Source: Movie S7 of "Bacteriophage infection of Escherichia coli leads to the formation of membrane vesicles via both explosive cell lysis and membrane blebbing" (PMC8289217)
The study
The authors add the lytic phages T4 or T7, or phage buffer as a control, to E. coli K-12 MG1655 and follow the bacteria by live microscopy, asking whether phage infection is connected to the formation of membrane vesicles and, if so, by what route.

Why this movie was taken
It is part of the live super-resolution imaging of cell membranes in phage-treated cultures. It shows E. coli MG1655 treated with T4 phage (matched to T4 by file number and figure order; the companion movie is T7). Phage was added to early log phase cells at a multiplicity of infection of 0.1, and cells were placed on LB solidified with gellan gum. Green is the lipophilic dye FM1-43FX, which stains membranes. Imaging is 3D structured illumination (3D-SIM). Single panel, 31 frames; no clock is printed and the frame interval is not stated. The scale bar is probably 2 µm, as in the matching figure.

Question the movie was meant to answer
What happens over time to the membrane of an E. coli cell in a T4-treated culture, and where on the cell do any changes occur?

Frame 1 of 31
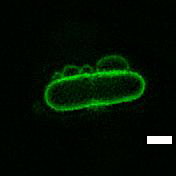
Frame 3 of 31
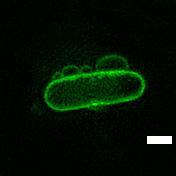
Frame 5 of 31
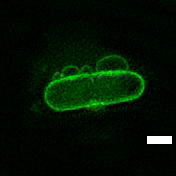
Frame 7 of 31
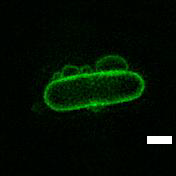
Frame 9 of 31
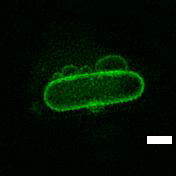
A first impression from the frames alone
One mid-cell bleb enlarges and decelerates while four older blebs on the same cell stay arrested. Seen: a blurred membrane foot at frame 1 becomes a rim by about frame 9, a hollow U by 12-13, and then grows slowly to about 0.45 of a scale bar by 31. The dome and rod keep their size. Inference: blebs on one cell are at different stages, and each seems to rise quickly and then stop, as if limited by pinned edges or by membrane supply. Alternative: a bleb that already existed slides or rolls around the rod into the image plane. That would also start blurred, sharpen, and slow down as it nears full profile. It would mean blebs are mobile, which is interesting in itself. Known: loss of outer-membrane anchorage can give blebs, but the growth law of a single bleb in a phage-treated cell is not given in the background.

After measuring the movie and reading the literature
One membrane bleb inflates, then slows; neighbours static
On one T4-treated E. coli cell, a faint mid-cell thickening turns within about a minute into a visible bubble of membrane almost half a micrometre high, quickly at first and then slowly, while four bubbles already on the other side of the cell keep their size.

The decisive test, bleb volume through the z-stack, cannot be run on a single plane, so growth is inferred rather than proved. What is seen is clear. On one T4-treated cell, 1 of 5 blebs opens at mid-cell while the other 4 hold their height. The new rim first separates from the wall at frame 7, reaches 10 px by frame 15 and only about 11.6 px by frame 31; the same measurement gives flat traces for the rest. Fig. 4a labels the series 0-60 s, so the interval is about 2 s, and the movie's bar is nearer 1 µm than 2 µm. Outward speed falls from about 8 to about 2 nm/s, to a height near 0.44 µm.

The movie has a focus rhythm: interior haze builds and resets at frames 7, 13, 21 and 26. The rim does not step at the last three, and frames with equal haze at start and end show quite different structures. Focus drift is not the cause.

Does the bleb inflate, or does a finished one slide into view? The height curve cannot say (AIC -55.6 v -52.7). The early foot favours inflation: in frames 1-3 it is about three quarters of its final width and as bright beside the wall as at the end, whereas a bleb still out of plane should be dim. A low wide cap that rises fits better than a rolled bleb. Against this, every fit is rough, the rolled fit stopped at its grid limit, the freest cap narrows its base instead of keeping it pinned, and in-plane fluorescence stops rising at frame 12 while the rim still moves. I put inflation at about 60%. Pinned edges and limited membrane supply are untested.

In the T7 movie, 1 of 2 arrowed blebs turns from blur to ring, enlarges and slows by eye; automatic fits failed. The other slides and changes shape, so blebs can move in this preparation. The two lysis movies have no comparable bleb, and the buffer control is only a still, so phage as the cause of this bleb is not tested here.

The authors mark this very bleb in Fig. 4a; they do not measure its course or mention the static neighbours. Fast bulging then slow swelling is known in antibiotic-treated E. coli, and inflation of a weakened patch to a steady size in eukaryotic blebs. What remains is a modest kinetic detail of one published event.

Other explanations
1. An existing bleb slides or rolls into plane: about 25% alone, more as a contribution to growth. FOR: blurred first frames; height curve fits nearly as well (AIC -52.7); in-plane fluorescence is flat after frame 12; haze inside the wall is 10-12.6 in frames 1-4, on the high side of later values (1.3-13.3); a T7 bleb goes from blur to ring in one frame and later slides. AGAINST: early brightness near the wall too high; centroid along the flank steady (-0.9 to -2.7 px, no trend), though this does not test movement around the rod; worst model fit (with the grid limit noted).
2. Focus drift: under 5%. Four blebs flat, no rim steps at resets 13, 21 and 26.
3. Dye accumulation or gain revealing a fixed ring: under 3%. The rim moves about 5 px and its brightness does not rise.
4. Light or dye stress rather than phage: open. The authors state buffer cells had no blebs, but Fig. 3b is a still.
5. The four may be growing too slowly to see: open; the limit is about 0.5 px (20 nm) per minute.
6. Inner-membrane bulge rather than outer-membrane bleb: open; one lipophilic dye cannot tell.

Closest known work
Nearest: PMC8289217 (opened): same cell and bleb in Fig. 4a; left as new are only the time course of one bleb and the static heights of its four neighbours.
PMC8372035 (opened, passages): beta-lactam-treated E. coli bulge in seconds, then swell over minutes (about 5 nm/s in radius). Same: fast then slow protrusion at similar speed. Differs: antibiotic, larger bulges (about 1 µm), ends in lysis.
PMC12448975 (opened, passages): untethered outer-membrane regions above a critical radius (about 12 nm) become vesicles. Same: patch-set protrusion; no live bleb kinetics in the passages read.
PMC5709380 (opened, passages): eukaryotic blebs inflate over a weakened patch to a steady state, some at fixed width. Different cell type.
PMC6737244 (opened, passages): peptide-treated Vibrio cholerae, expanding membrane blebs, images at 30-60 s. Dying cells.
PMC4834629 (abstract only): explosive lysis vesicles in Pseudomonas.

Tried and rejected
Circle fits of the T7 upper-left bleb gave radius about 6 to 9 px in one run, but sat on the search limit, and a second run jumped to wrong optima; its enlargement is reported from images only. The T7 dome fit wandered (11.5-19 px) and is not used. Haze inside the wall as a sign of an out-of-plane bleb was too scattered to decide. Circle fits of the target in frames 1-10 were unstable. The first roll simulation stopped with an error, redone in checks. Growth-law fitting cannot separate inflation from rolling.

